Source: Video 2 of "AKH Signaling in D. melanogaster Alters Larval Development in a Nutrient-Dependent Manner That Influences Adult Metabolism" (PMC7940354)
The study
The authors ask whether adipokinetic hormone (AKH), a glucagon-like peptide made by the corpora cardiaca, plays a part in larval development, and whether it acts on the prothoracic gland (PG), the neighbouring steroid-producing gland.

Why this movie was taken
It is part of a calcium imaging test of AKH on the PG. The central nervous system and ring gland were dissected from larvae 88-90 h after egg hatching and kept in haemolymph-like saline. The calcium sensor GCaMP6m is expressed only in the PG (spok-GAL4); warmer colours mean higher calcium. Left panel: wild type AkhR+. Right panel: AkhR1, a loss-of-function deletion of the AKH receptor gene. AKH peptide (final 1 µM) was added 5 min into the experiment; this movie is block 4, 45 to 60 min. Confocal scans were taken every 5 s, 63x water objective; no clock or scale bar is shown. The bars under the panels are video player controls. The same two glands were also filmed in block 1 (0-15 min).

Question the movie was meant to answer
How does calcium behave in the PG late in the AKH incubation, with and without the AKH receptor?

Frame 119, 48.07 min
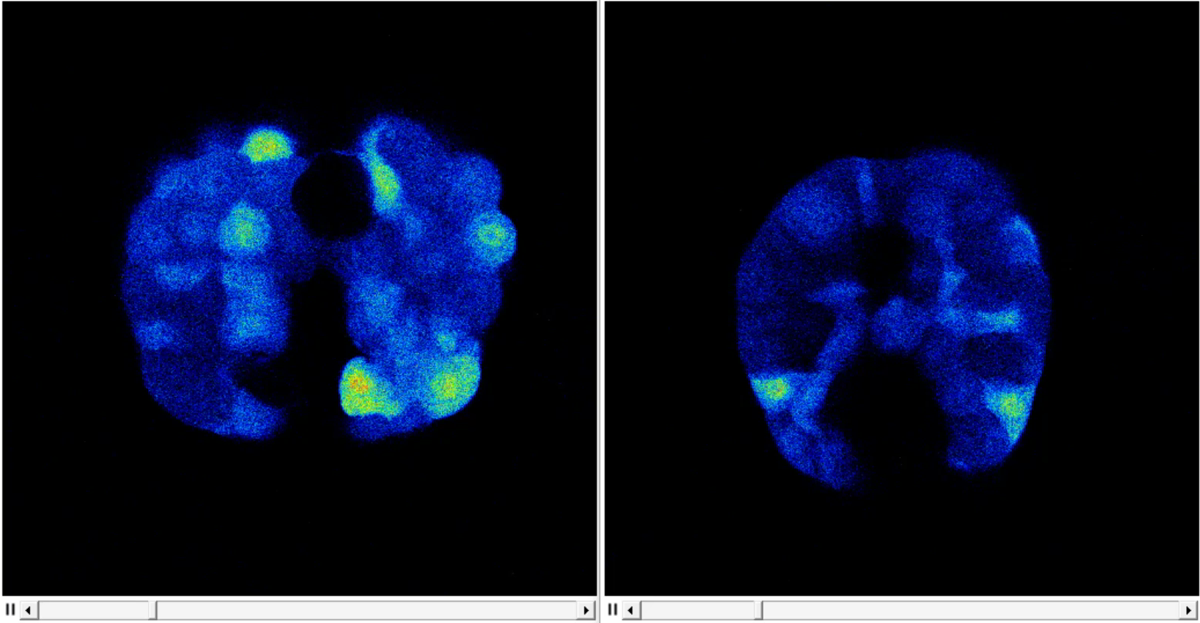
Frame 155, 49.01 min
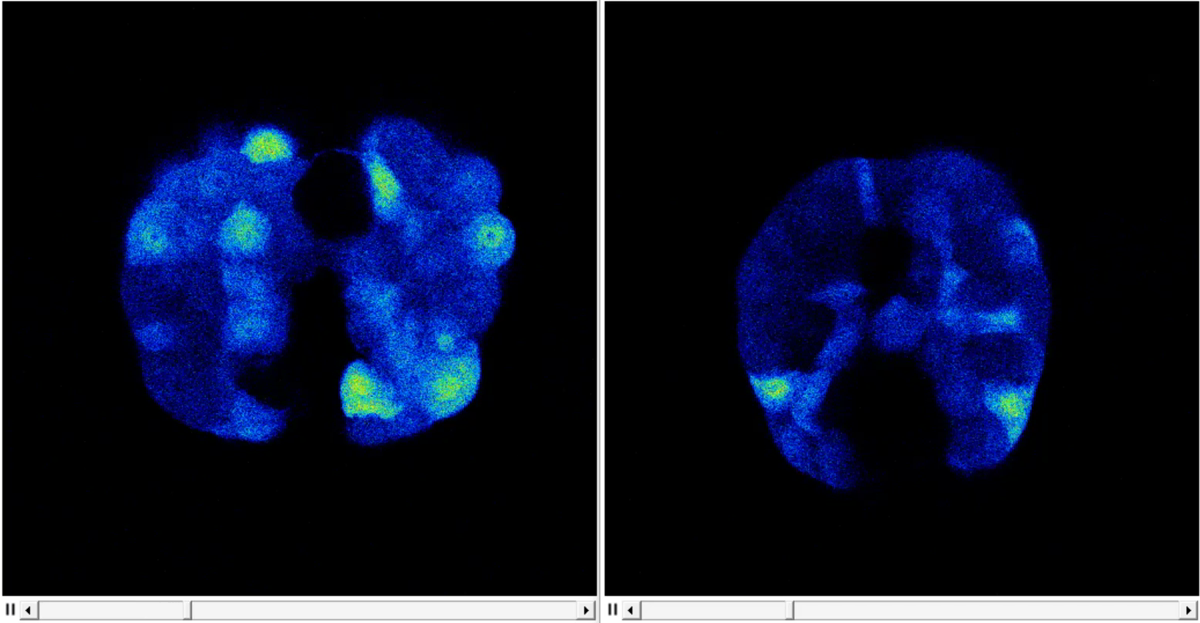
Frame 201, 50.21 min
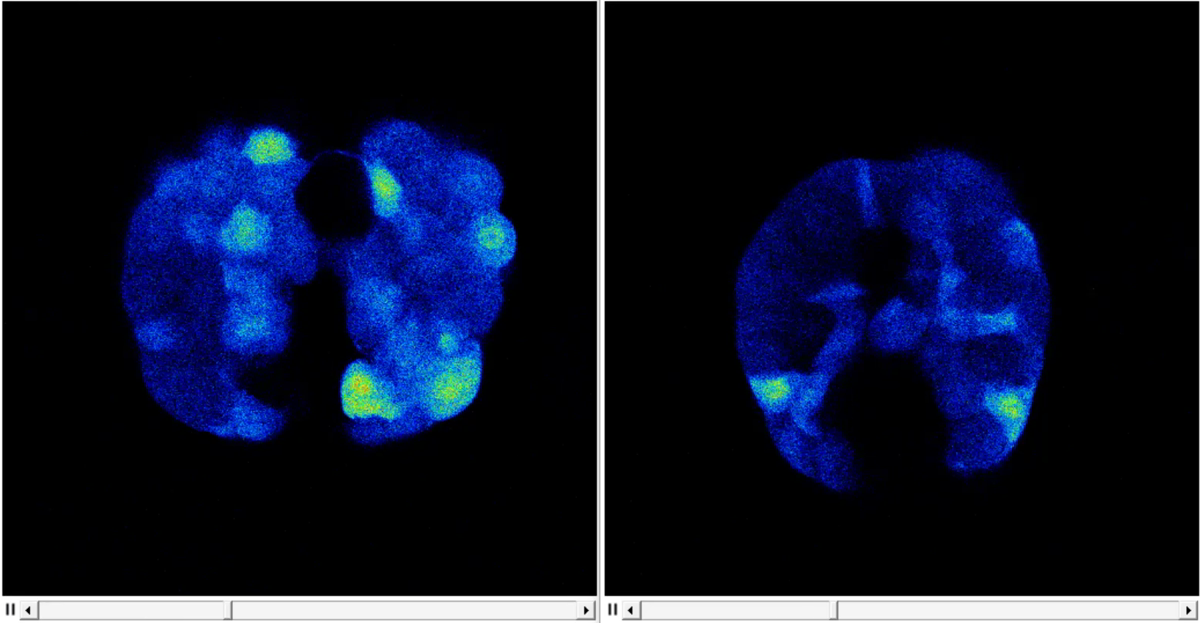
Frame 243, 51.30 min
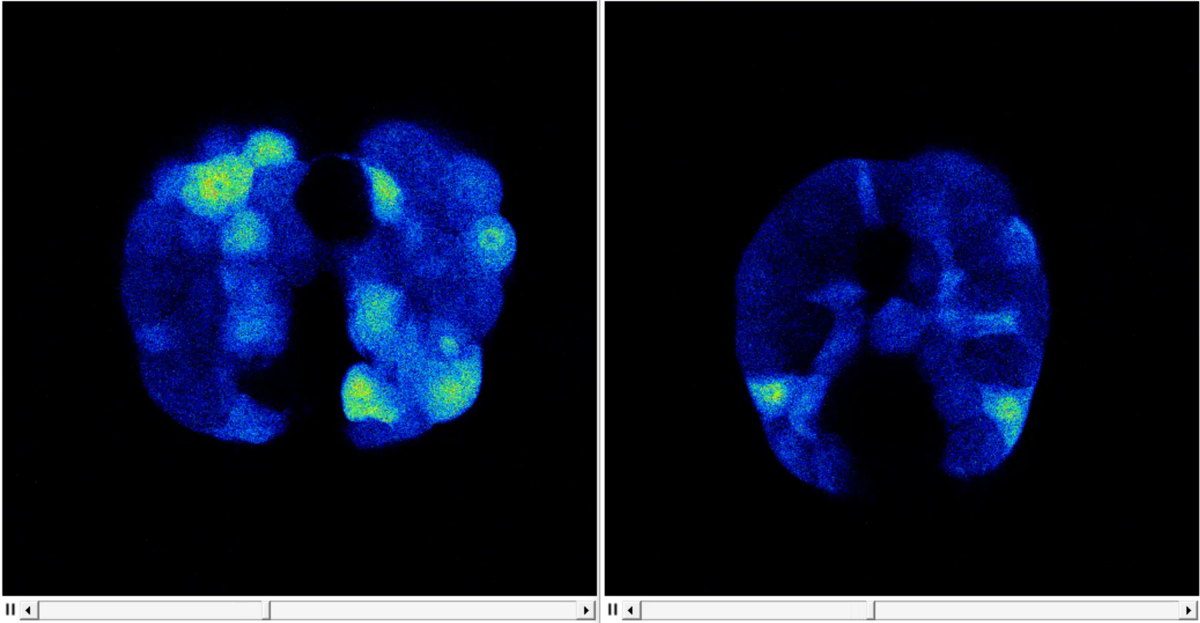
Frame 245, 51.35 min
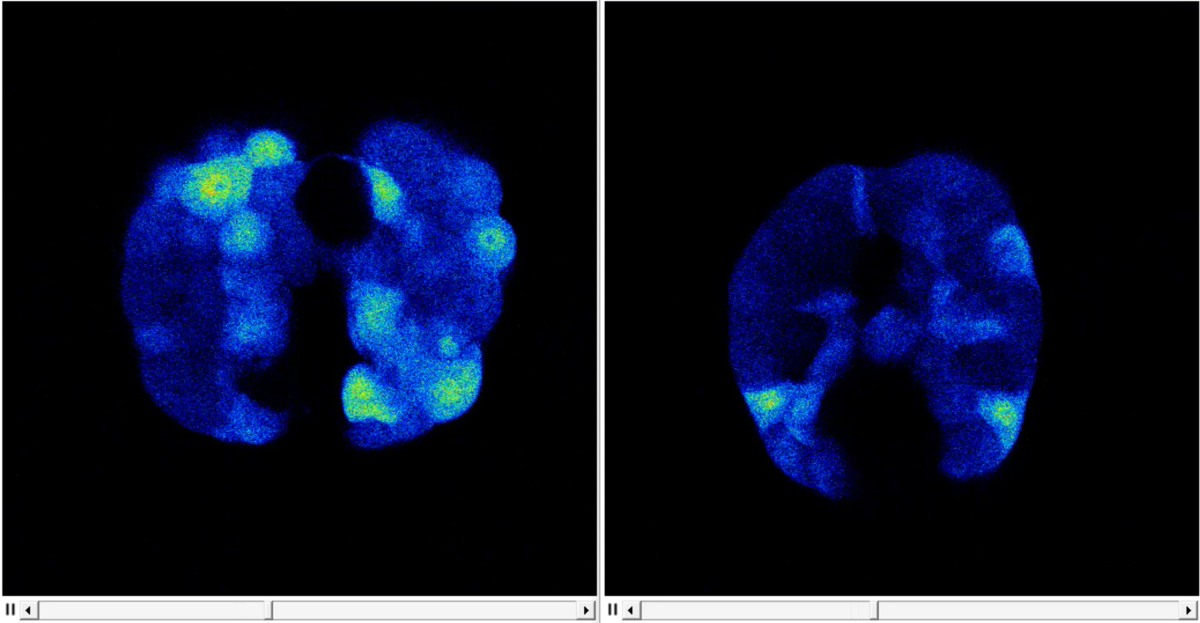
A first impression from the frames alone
Repeated inner-then-lateral firing every 3-4 min, as if one cell paces another through a threshold. Seen: a lens-shaped inner profile brightens before the lateral cell near 48.0, 52.0, 55.2 and 58.6 min, with a lead of about 10-30 s. The inner rise is weak and gradual and the lateral rise is steep. The lateral peak never drives the inner cell higher again. Inference: a slow pacemaker cell passes calcium or IP3 to a follower, whose regenerative release is gated by a threshold or by store refilling. The alternative is one shared input with different delays. A fixed leader-follower pair inside an endocrine gland bathed uniformly in AKH is not predicted by simple receptor activation. Four cycles in one gland do not prove periodicity.

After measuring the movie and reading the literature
One gland cell repeatedly fires before its neighbour
In one fly steroid gland bathed in the hormone AKH, a small cell brightened with calcium four times in 15 minutes, and each time the larger cell touching it followed 10 to 32 seconds later; whether the first cell causes the second to fire was not tested.

The prothoracic gland makes the steroid that drives moulting. Late in an AKH incubation, two touching profiles in the left lobe of one wild-type gland brighten in turn: a small lens-shaped one, then a larger lateral cell.

The order is real. Using only true scans, a monotonic inversion of the colour map and drift correction, the lens leads by 10, 22, 15 and 32 s in 4 of 4 cycles. Onset maps show two flat plateaus with a sharp border, so these are almost certainly two cells rather than a wave within one. One cycle coincides with a tissue jerk, and in another, distant regions rise together with the lens. Parts of the description fail: the lens is dim but its relative rise equals the lateral cell's, and it is not consistently slower. A threshold is not shown.

Whether one cell paces the other is untested. The needed experiments (ablating the leader, Inx2 knockdown, volume imaging) cannot be done from these files, and the mutant panel was not analysed. Four cycles do not decide it: independent oscillators would keep this order in 1.4-7% of simulations, about double if either order counts, and the pair was chosen by eye. Its own shift test (p = 0.022, six pairs) does not survive correction, and neighbour clustering in this gland is p = 0.025 or 0.12 depending on the null.

The better support is pooled and comes from one other gland, wild type with TTX: 25 of 61 events follow a touching cell within 4-35 s, against about 15 expected under either null. Yet 36 of 61 are not led, none of 72 individual pairs survives correction, and computed masks may split cells. Ordered routes recur only twice each. TTX makes nerve firing an unlikely cause in that gland (inference). An unseen cell driving both remains possible.

The source paper counts spikes per block (Figure 4, Supplementary Figure 4) and gives no traces or firing order. The nearest paper opened shows AKH-driven oscillations of about 200 s in fat body, with local pacemakers and Inx2-dependent spread ex vivo; wing discs are modelled with initiator and standby cells. Only the tissue is new here, and Yamanaka 2015, on this very gland, was not available.

Verdict: fixed order seen in one pair; local recruitment is the likeliest reading at about 55%; cause, gap junctions, threshold and a true pacemaker are untested.

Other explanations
1. Shared trigger (an unseen out-of-plane cell, a locally released signal, motion) with different delays. About 25%. For: one confocal plane; in cycles 3 and 4 distant regions also rise near the lens onset. Against: distant regions do not rise with cycle 1, and uniform AKH alone sets no phase. An unseen cell driving both would look identical.

2. Two independent oscillators of similar period, in phase by chance. About 16%. For: 1.4-7% per preset order, post-hoc choice, threefold spread of lags, no pair survives correction. Against: neighbour ordering exceeds chance in the TTX gland, though that does not test this pair.

3. Artefact, or one cell seen as two (drift, bleed-through, intracellular wave). About 4%. For: cycle 3 jerk. Against: small motion in the other three; a control spot beside the lens stays near flat; two flat plateaus with a sharp edge rather than a gradient.

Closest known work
Nearest: PMC11696257 (opened in passages). AKH drives calcium oscillations of about 200 s in Drosophila larval fat body; local waves start from multiple independent pacemakers and ex vivo spread needs Inx2. Same: hormone, cultured larval tissue, interval close to about 210 s here, local spread. Differs: fat body, many cells, gap-junction tests. Left as new here: only that one pair in a prothoracic gland, plus above-chance neighbour ordering in a second gland, shows similar behaviour, without mechanism.

PMC8601605 (opened in passages): wing-disc model and experiments with initiator and standby cells joined by gap junctions; essentially the proposed mechanism, other tissue.

PMC5317010 (opened in passages): wing-disc oscillatory waves from recurring sub-regions, regenerative, stopped by carbenoxolone; also in follicle epithelium.

PMC7940354 (source, opened): same recordings, spike counts only.

Yamanaka et al. 2015 (PG calcium spikes, source of micro/macrospike terms): not reachable, not read; it may already describe spread between PG cells.

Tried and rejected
- Repeated frames as false timing: only changed frames used.
- Summed RGB as intensity: rejected, not monotonic in this colour map.
- Lens as part of the lateral cell: rejected by the two-plateau onset maps.
- Weak, gradual leader and steep follower as a rule: rejected by amplitudes and rise times.
- Circular-shift test on the pair (p = 0.022): weak only; periodic signals, six pairs tested, post-hoc choice.
- Individual leader-follower pairs in the TTX gland as proof: rejected, none of 72 survives correction; only the pooled test is kept.
- The cell above (213,183), firing at 365 s, as common driver: rejected, it precedes the pair only in cycle 2.
- Mutant panel: not put through the test; the frames supplied show one clear transient.

